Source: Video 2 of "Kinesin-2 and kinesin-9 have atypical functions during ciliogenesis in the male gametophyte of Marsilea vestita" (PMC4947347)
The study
The authors place dry microspores in water, where they develop into male gametophytes that make motile, ciliated male gametes (spermatozoids). They use RNAi, adding double-stranded RNA at hydration, to silence one kinesin at a time, and examine how the gametes develop, form cilia and move.

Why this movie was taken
It is the untreated control, with no dsRNA, for comparison with movies of knockdown gametes. Live spermatozoids in culture medium were filmed in a shallow dish with a coverslip bottom by differential interference contrast (DIC); there is no fluorescent marker, and grey levels show optical relief. Single panel. A normal spermatozoid is described as corkscrew-shaped, with about 140 cilia along a coil at the anterior part of the cell. Controls are released at about 11 h after hydration. The printed clock runs from 16:16:33.202 to 16:16:48.420, about 15.2 s over 381 frames (about 25 frames per second; the methods state 30). No scale bar is given.

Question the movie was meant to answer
How does an untreated spermatozoid move, and does its position or orientation change over time?

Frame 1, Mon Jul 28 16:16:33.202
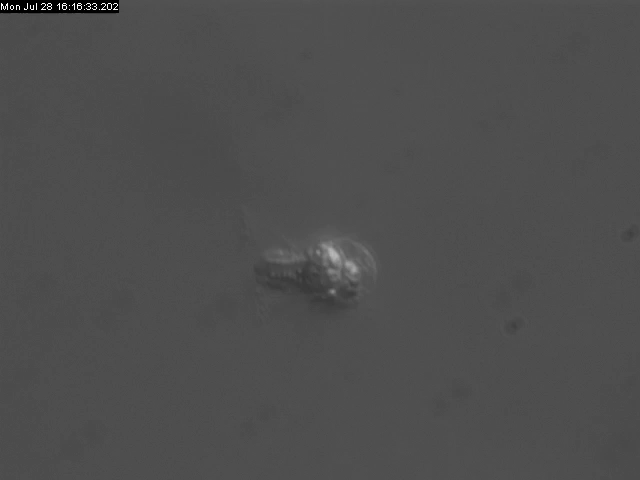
This is a single fern spermatozoid, a swimming gamete whose job is to carry a nucleus through water to the egg. From other work, each cell builds about 140 basal bodies de novo from a blepharoplast, spaces them along a microtubule ribbon that coils with the elongating nucleus, and grows a cilium from each. Dynein-driven bending of these cilia normally makes the coil rotate and pull the cell forward, coil first. Kinesin-2 commonly powers intraflagellar transport that builds cilia, while kinesin-9 has been linked to ciliary motility elsewhere, so this untreated cell sets the baseline against which the knockdowns are judged.

The gamete is already free of the spore wall and has its differentiated, polarized form. Its narrow end carries regularly repeated ridges, which fit the gyres of the anterior coil or the rows of ciliary bases along them. Faint oblique streaks flaring from that end into the medium are probably cilia. The broad posterior holds strongly refractile bodies, probably starch-filled plastids, inside a thin-walled, rounded bulge that looks like the cytoplasmic vesicle retained from the spermatid. One frame cannot tell whether the cilia are beating or whether the cell is swimming, turning in place or held to the coverslip.

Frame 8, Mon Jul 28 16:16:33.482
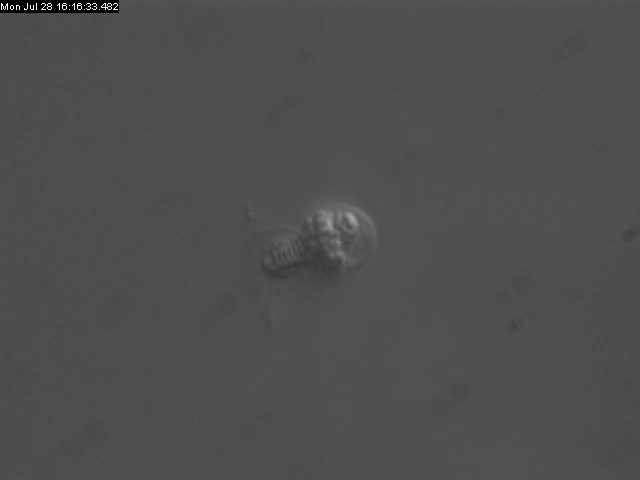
The spermatozoid is rolling and swinging almost in place, so its motor machinery is active. Within 0.28 s its long axis tilts by roughly 20 to 30 degrees, with the plastid-bearing posterior sweeping sideways while the coil shifts only slightly and makes no clear forward progress. The refractile bodies regroup, from a cluster filling much of the rear to a band across the neck with one rounded body behind it. The coil's ridges also change, becoming distinct parallel bars. Since both ends change together, the whole cell is probably rolling about its axis; organelles shuffling inside the vesicle would not alter the coil. The bars now favour coil gyres over ciliary bases.

The fine streaks beside the coil change angle and shape from frame to frame, consistent with beating cilia, though this frame rate probably undersamples the beat. Dynein-driven beating along the helix probably supplies the torque. Why it yields turning rather than travel is unclear: drag from the bulky vesicle or contact with the coverslip could contribute.

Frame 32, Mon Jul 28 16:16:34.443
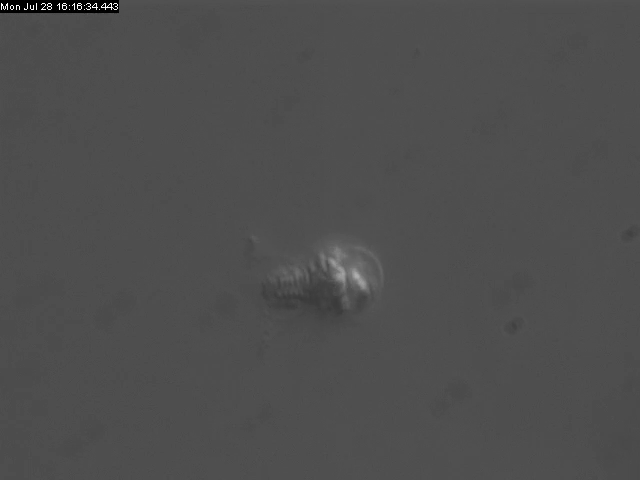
The spermatozoid is rolling and wobbling periodically, so its cilia are delivering sustained torque. Its tilt and plastid pattern nearly repeat after about 0.64 s: the plastids lie across the neck with a rounded body behind, form two oblique bands, spread as the posterior swings over, then return to the first arrangement. If each repeat is one full roll, this implies about 1.6 turns per second; faster turns falling between the sampled moments, or a rocking back and forth about the long axis, would give the same repeat. The earlier tilt was therefore part of a repeating wobble, between about level and 30 degrees, with the posterior probably tracing a cone because of uneven cargo or off-axis thrust.

Coil and vesicle swing together as one body. Compared at matching phases, the cell drifts roughly a tenth of its length sideways per cycle, with almost no advance coil-first. It is therefore not firmly anchored; rolling along the coverslip would produce such drift, though flow could too. Faint streaks persist beside the coil through the roll, as expected for cilia encircling it, but individual beats remain unresolved.

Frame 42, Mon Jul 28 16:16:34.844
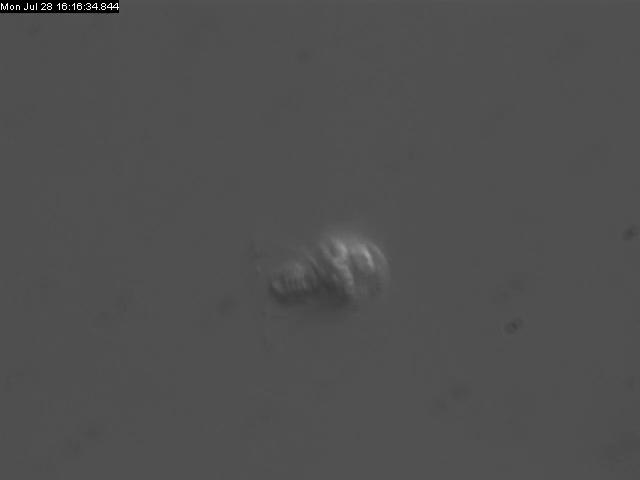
The spermatozoid keeps rolling and wobbling, and the view may now include a change in depth. Plastids first gather into an oblique band that leaves part of the vesicle clear, then spread across the posterior. About 0.3 s into the interval, both plastids and coil blur, so the cell either moved or tilted out of focus or the focus was changed; nothing in the medium gives a reliable depth reference. As detail returns, the long axis has tilted a further 10 to 15 degrees and the coil looks shorter, possibly because its tip points partly toward or away from the viewer. A conical wobble would do this, but flat rolling along the coverslip is not excluded.

The coil tip makes no forward progress; the whole cell shifts slightly toward its posterior. Torque therefore still exceeds useful thrust, perhaps because the tip is obstructed or the vesicle adds drag. A faint fringe ahead of the coil, wider than the coil itself, probably marks the reach of the beating cilia.

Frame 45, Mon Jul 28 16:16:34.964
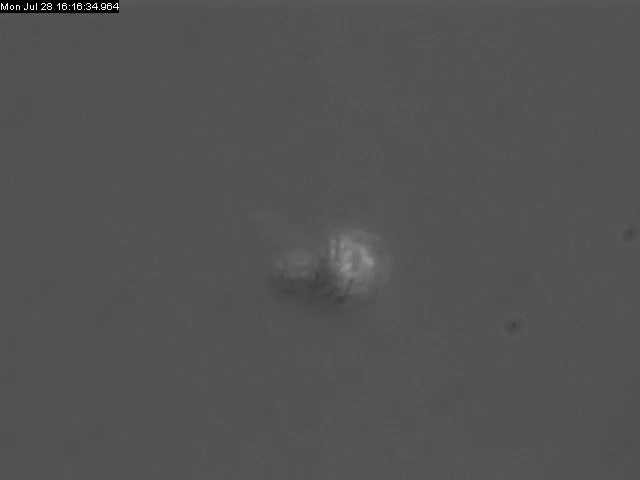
The spermatozoid keeps rolling and wobbling, with the coil now making the larger sideways swing. In 0.12 s the long axis turns back by roughly 10 to 15 degrees while the vesicle stays nearly in place. Earlier the posterior swept more, so the cell does not seem to pivot on a fixed coil tip; this weakens the idea that the tip is stuck. The plastids change from oblique bands to bands across the vesicle, then a ring-like cluster. At the estimated 1.6 turns per second, the cell would roll about 70 degrees in this time, enough to explain the change without organelles moving inside.

The coil's gyres blur and the cilia fade, while the cell makes no clear advance. Tilting in depth could cause this, but the illumination starts to brighten in the same moments, so the microscope was probably being adjusted and a focus change is as likely.

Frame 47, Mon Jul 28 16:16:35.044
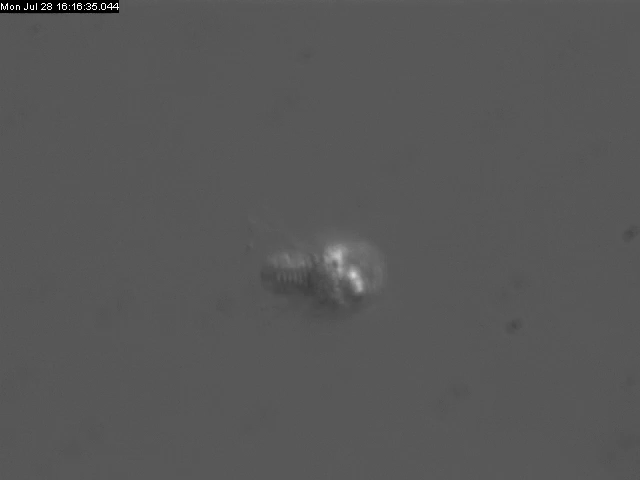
The spermatozoid continues to roll, and the vesicle now makes the larger sideways swing while the coil holds its lateral position. Within 0.08 s the long axis tilts by roughly 5 to 10 degrees. The ring-like plastid cluster opens into a patch at the neck and a separate oblique body, leaving the rear of the vesicle clear. The expected roll at 1.6 turns per second is about 45 degrees, which could bring this pattern into view, with the plastids lying to one side of the vesicle.

The coil regains about six evenly spaced bars, so its gyres keep their spacing through the wobble, probably because the microtubule ribbon and condensed nucleus stiffen it. The tip reaches slightly farther forward while the rear edge barely shifts; this fits the coil coming back into focus, or levelling into the focal plane, better than swimming. The illumination is still brightening, so refocusing by the operator remains possible and the depth wobble uncertain. Faint filaments beside the tip reappear, probably cilia.

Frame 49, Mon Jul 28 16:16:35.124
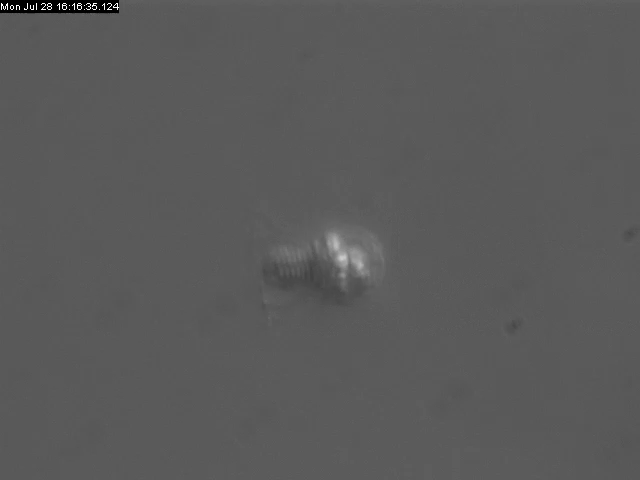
The spermatozoid keeps rolling, but now its whole body shifts sideways: the coil and vesicle move together by about 5 to 10% of the cell's length in 0.08 s, with only a slight tilt. A pivot at either end would not do this, so the wobble probably includes a sideways orbit of the cell's centre, as expected if ciliary thrust is unbalanced around the axis. The tip still does not advance.

The plastids at the neck resolve into a beaded row, with the oblique body behind spreading into a second row, consistent with continued roll. The coil's bars now reach across more of its width, probably because a different face of the helix is in focus.

Fine filaments beside the tip fade on one flank and appear on the other, roughly perpendicular to the axis. The expected 45-degree roll is too small to carry the same cilia across, so these are probably different cilia, caught at a visible beat phase or in focus.

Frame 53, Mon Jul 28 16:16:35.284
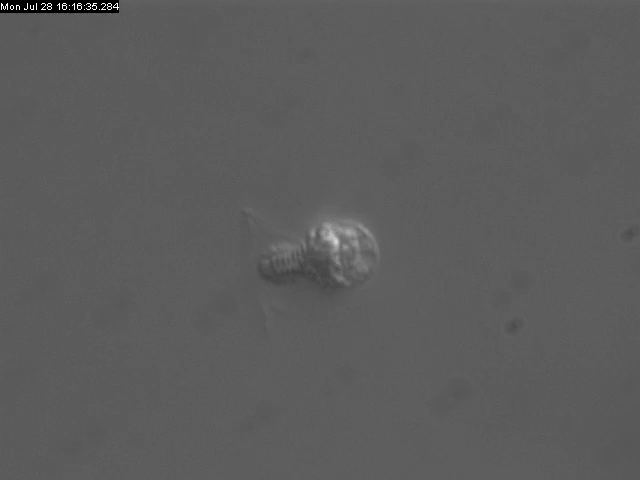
The spermatozoid keeps rolling with only a slight tilt, and for once coil and rear edge shift together coil-first, by roughly 5% of the cell's length in 0.16 s. That is no bigger than its wobble, so it is not yet evidence of swimming.

The plastid row at the neck persists and resolves into separate granules. The second row breaks up into a loose ring, exposing the vesicle's thin wall and largely clear rear. The expected quarter turn could do this, although the cell is also in sharper focus. The plastids therefore seem packed against the coil, leaving the rear vesicle mostly fluid.

Long fine filaments now flank the coil on both sides at once, one side forming a peak that slopes back to the neck. They hold nearly the same place while the cell rolls, so I revise my reading of individual cilia caught mid-beat: these lines more likely mark the edge of the beating array, or cilia bundled in step, though beat-frame aliasing could also make them look steady.

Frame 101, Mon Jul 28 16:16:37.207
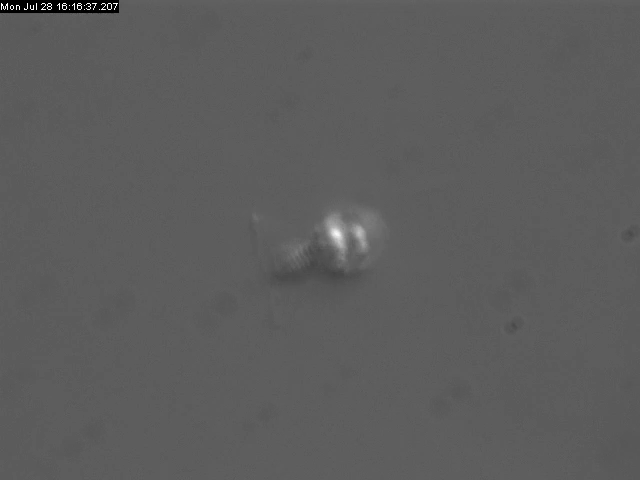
The spermatozoid keeps turning and wobbling at about the rate estimated earlier, so its cilia deliver steady torque. The plastids line up as the same two bands across the vesicle three times, 0.64 s apart, and form a different, patchier mass at the half-turns between. The axis swings with them, from about 10 to over 30 degrees of tilt and back. Within one cycle the rear plastid body crosses the vesicle from one flank to the other and then crosses back. That fits a full roll if near and far faces are seen in turn, but a large rocking about the long axis would look similar, so 1.6 per second is secure as a rhythm and only probable as a roll rate.

The cell still does not swim. At matching band views its position is nearly the same, and over the whole 1.9 s it shifts about a tenth of its length backward. The coil and plastids blur and stay soft, probably because the cell moved or tilted in depth, though a focus change remains possible.

The long filaments shift with the coil, now lying almost straight across near its tip, which favours cilia over loose debris. They are clear with the two-band view and faint or absent half a turn later. I had read them as holding steady through the roll, but their visibility seems to depend on roll phase.

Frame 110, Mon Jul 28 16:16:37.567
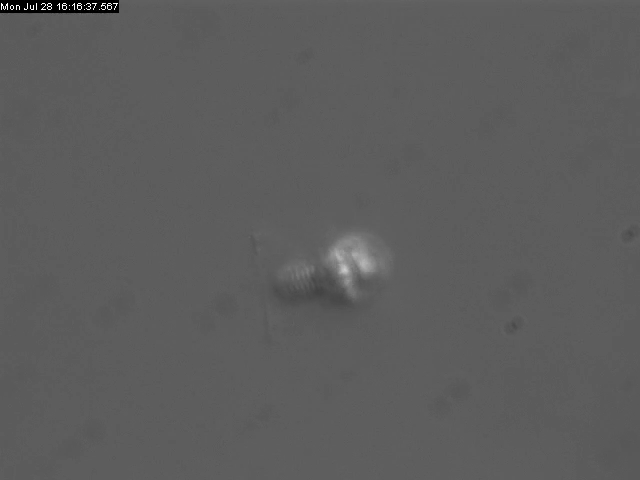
The spermatozoid keeps rolling, but it also slips sideways: coil and vesicle together move by roughly a fifth of the cell's length in 0.36 s, broadly in one direction, while the long axis tilts only slightly. This exceeds the shifts seen over single views, yet the interval covers only about half a turn, so it could be one side of the orbit or true drift. The tip gains no ground coil-first.

The two plastid bands first resolve into granules, then turn oblique, and finally form a slanted band beside a diffuse mass. That fits about half a roll at the estimated rate, though blur in depth contributes. The coil regains clear bars as its pitch holds.

The long filaments ahead of the tip move sideways with the cell, so they probably belong to it, most likely cilia or their outer envelope. They fade and return within this half-turn and are visible at its end, which weakens my earlier link between their visibility and roll phase; focus or the beat itself may matter more.

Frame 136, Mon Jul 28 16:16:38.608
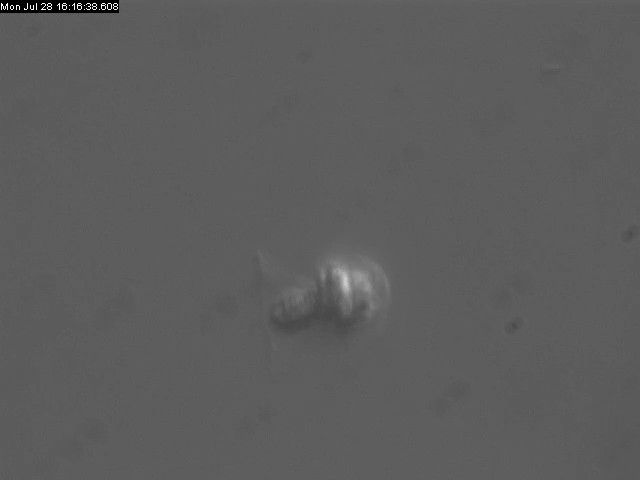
The spermatozoid keeps rolling and moves sideways without swimming forward. Coil and vesicle together shift by about a fifth of the cell's length over 1.04 s, mostly in the final 0.16 s, while the tip gains almost no ground. That late jump could be one side of an enlarged orbit, a push from unbalanced cilia or a brief flow; net drift is still unproven.

The long axis swings between about 10 and over 30 degrees of tilt, a wobble of 20 to 25 degrees. An oblique plastid band with a separate body behind recurs after about 0.72 s, roughly as expected for steady roll. Midway, coil, plastids and filaments all blur and then recover, so a movement in depth is likely, though refocusing is possible.

The final view shows fine parallel ridges continuing from the coil onto the vesicle's front, probably wider posterior gyres wrapping it. The filaments again form a peak sloping to the neck, supporting a recurring outline of the ciliary array.

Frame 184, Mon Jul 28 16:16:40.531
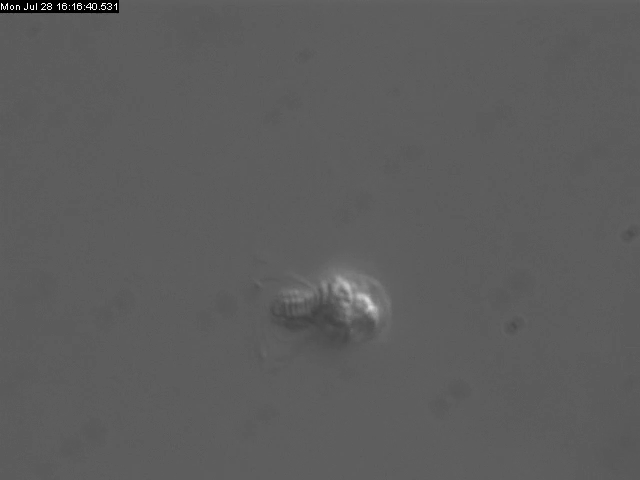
The spermatozoid keeps rolling without travelling, so nearly three expected turns of ciliary work bring no forward gain. After 1.92 s the coil tip and rear edge are almost where they started along the axis, although the long axis has levelled from about 20 degrees. The tilt now peaks about every 0.7 s and the plastid pattern repeats about every 0.67 s, so the rhythm is a little slower than at the start, near 1.5 per second. Oblique plastid masses also appear at some half-turns early on, so rolling was irregular there or tilt altered the view.

Midway, coil and plastids blur strongly while the long filaments ahead of the tip remain visible as a line. The body and filaments therefore lay at different depths, as expected if cilia reach well beyond the coil, whether the cell or the focus moved.

Once sharp again, the coil shows regular gyres continuing toward the neck, and separate plastid granules fill the vesicle. Curved filaments flare forward from the neck on both flanks, favouring actual cilia or bundles over merely an optical edge.

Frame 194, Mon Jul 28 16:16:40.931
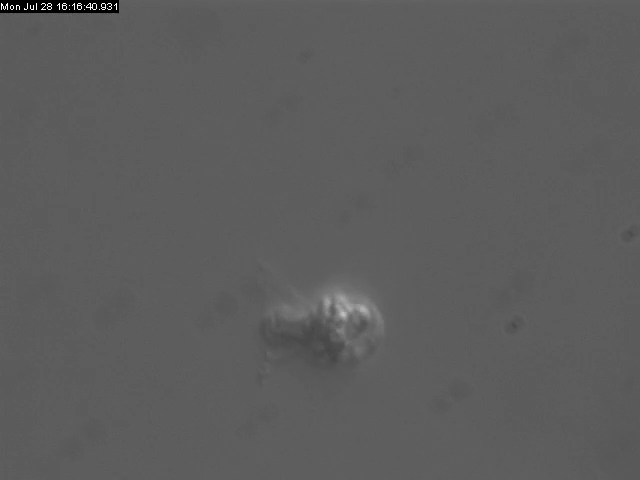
The spermatozoid keeps rolling, and it steps sideways in two phases: the coil swings first, then the vesicle follows. Over about 0.2 s the long axis tilts roughly 20 degrees as the coil moves aside while the vesicle nearly holds; over the next 0.2 s the coil stays put and the vesicle swings in the same direction until the cell is level again. The whole cell ends nearly a fifth of its length to the side. This order fits a conical wobble or unbalanced ciliary thrust better than a uniform push by flow, but half an orbit could look the same. The coil-first gain, 5 to 8%, stays within the wobble.

The oblique plastid mass becomes a band at the neck, leaving much of the rear clear, then a curved row joins it and the two outline a ring around a hollow. About 230 degrees of expected roll could explain this if the plastids lie around a clear space.

The coil's gyres are crisp through the swing and soften at the end, while one flank's filaments straighten from curved to a line sloping to the neck, probably cilia caught at another beat phase or depth.

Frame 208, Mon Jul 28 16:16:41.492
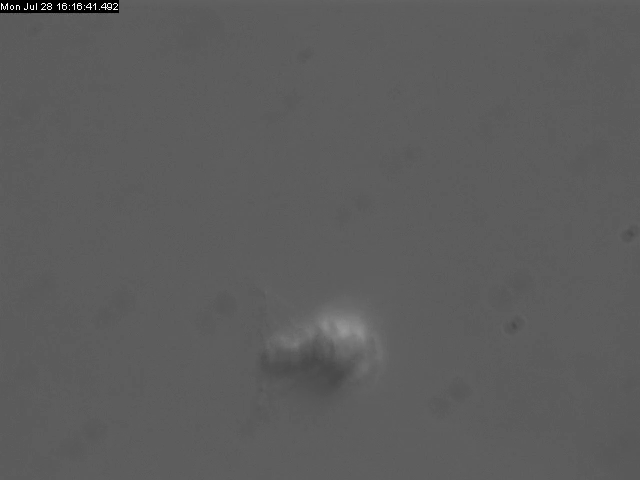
The spermatozoid keeps its wobbling, coil-leading motion and moves about a fifth of its length sideways again, still with no coil-first gain. The vesicle first swings slightly one way, then the coil swings the other way until the axis tilts about 20 degrees, and the vesicle follows late, leaving a smaller tilt. Repetition of the coil-first order supports unbalanced ciliary thrust at the coil, with the bulky vesicle dragged behind; at this size drag, not weight, would hold it back. A depth-tilted orbit could look similar.

The plastid ring disappears within 0.08 s as coil and vesicle blur, partly recover and blur again. The cell could have moved in depth or the focus changed; no reference in the medium separates these. The ring has not returned after most of an expected turn; blur prevents this from testing the roll rate.

Beside the coil tip, the straight line to the neck fades, a short hooked filament appears, and a faint sloping line follows. This changing curvature favours bending cilia or bundles over a fixed optical outline.

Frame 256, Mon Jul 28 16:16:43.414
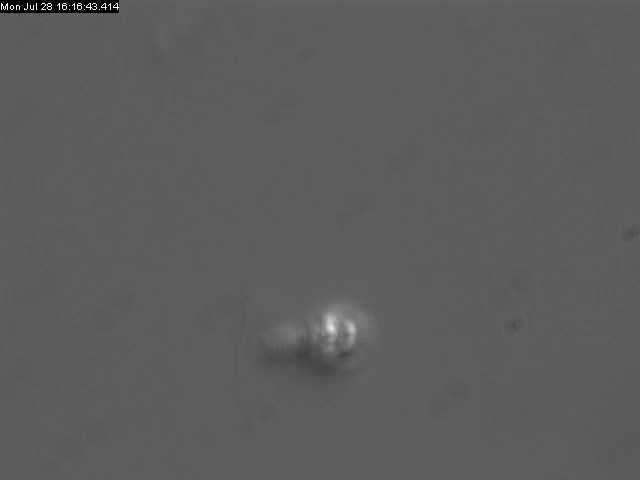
The spermatozoid keeps rolling, and its tilt now alternates with the roll, so the wobble seems built into the cell's own rotation. The oblique plastid mass appears with the coil swung to one side three times, about 0.64 s apart. At the half-turns between, the plastids form bands or a ring around a clearer rear and the axis is closer to level or tilted the other way, a swing of about 30 degrees. The ring lost to blur earlier has returned. Off-axis ciliary thrust or lopsided cargo could lock tilt to roll this way.

The sideways drift now stops and reverses. The cell first edges further in the direction of its earlier steps, then comes back, ending about a tenth of its length nearer its original line, with little coil-first gain. A faint, unfocused object enters the field and drifts the other way, but it lies at another depth and cannot tell whether flow moves the cell.

At the end the coil is softer than the plastids, so the axis probably tilts in depth. Several separate streaks fan from both flanks midway, then a faint line crosses ahead of the tip, favouring distinct cilia or bundles.

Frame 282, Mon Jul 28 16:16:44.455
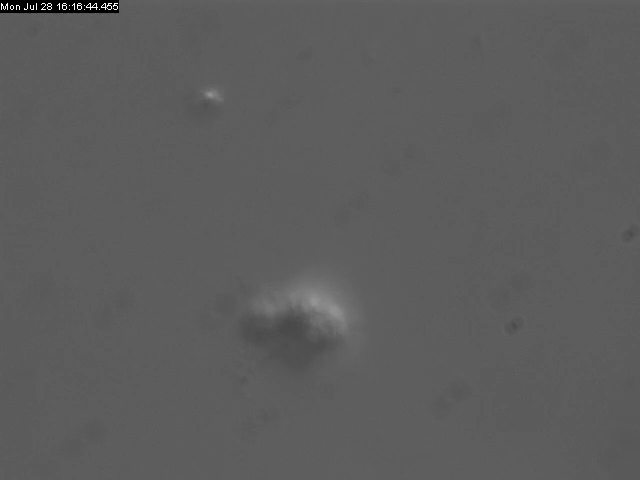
The spermatozoid keeps rolling, and its tilt in depth seems tied to the roll, supporting the conical wobble. When the plastids form two bands and the coil swings aside, the coil is soft while the plastids stay clearer. This combination returns after about 0.68 s, and the levelled posture with a crisper coil after about 0.72 s. These repeats suggest 1.4 to 1.5 turns per second, slightly below the first estimate, so the cell has probably slowed a little.

In the final 0.16 s the whole cell blurs strongly just as the drifting object sharpens. A focus change explains both most simply, though the cell could also have moved in depth.

Both ends finish roughly 10 to 20% of a cell length coil-first, and the cell has moved about a fifth of its length sideways, continuing back toward its original line. Defocus makes its edges uncertain, so swimming remains unproven. Filaments near the tip are clearer before the blur, then lost.

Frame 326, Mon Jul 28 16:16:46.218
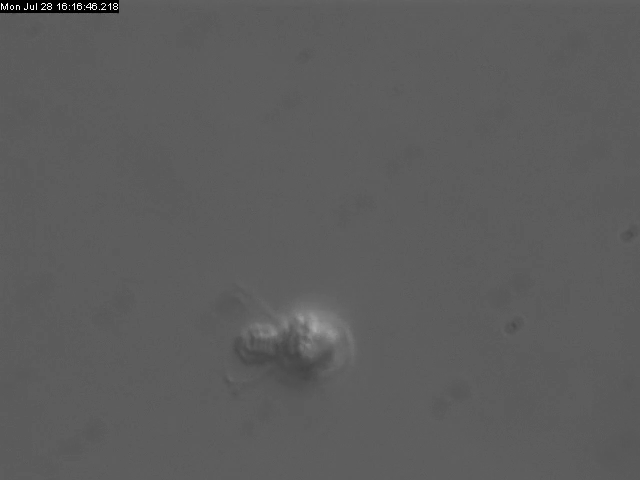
The spermatozoid stays almost in place along its axis while the water around it appears to move, so its ciliary work may be going into pumping as well as turning. Over 1.76 s the cell gains only about 5% of its length coil-first, while it ends roughly a fifth of its length to one side, again away from its original line. Coil-swung postures return at uneven intervals, from about 0.5 to 0.9 s, so heavy blur leaves the roll rate poorly tested here.

The neighbouring object travels toward the coil from about two cell lengths away, changing profile as if tumbling, and speeds up from about 0.85 to 2 cell lengths per second before it vanishes close by. A second, smaller body passes in much the same direction. Acceleration toward the coil is what inflow drawn by beating cilia would produce, although self-propulsion or a general current is possible, and the object's depth differs from the cell's.

The cell stays blurred for nearly the first second, then its gyres, granules and thin vesicle wall sharpen together, with no sign that the coil or vesicle has been remodelled. At the end, a straight filament slopes forward from the neck on one flank and a curved one lies on the other, probably cilia or bundles.

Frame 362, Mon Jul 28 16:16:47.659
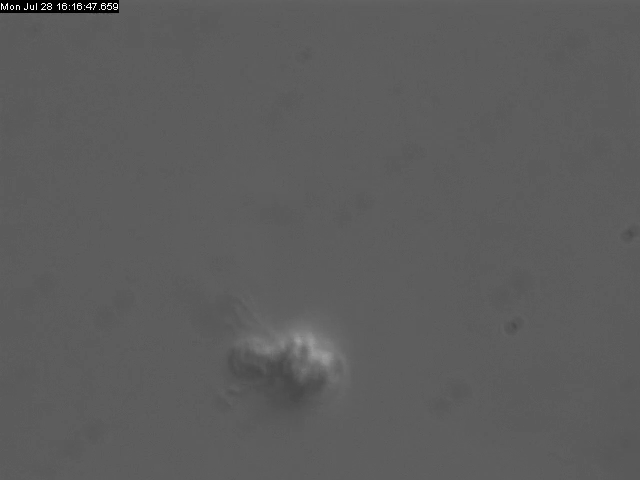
The spermatozoid keeps rolling, and most of its sideways step here looks like one side of a repeating orbit. A sharp, coil-dominated view, a shifted view with softened gyres but readable plastids, and a tilted view in which the whole cell blurs each return after about 0.72 s. Because blur recurs with posture, the cell probably tips and moves in depth as it rolls, which supports the conical wobble over random refocusing.

The cell ends about 15% of its length to one side, but it held nearly this position at the same phase one cycle earlier and swung back in between. Drift from cycle to cycle is therefore only a few per cent now, unlike the larger shifts earlier, which outlasted many cycles. The small coil-first gain, about 5%, continues a slow creep coil-first but does not by itself establish swimming.

The repeats favour about 1.4 turns per second, so the cell is probably turning slightly more slowly than at the start. Curved filaments recur on one flank in the tilted view, and several near-parallel streaks now rise from the other, probably cilia or bundles whose visibility partly follows the roll.

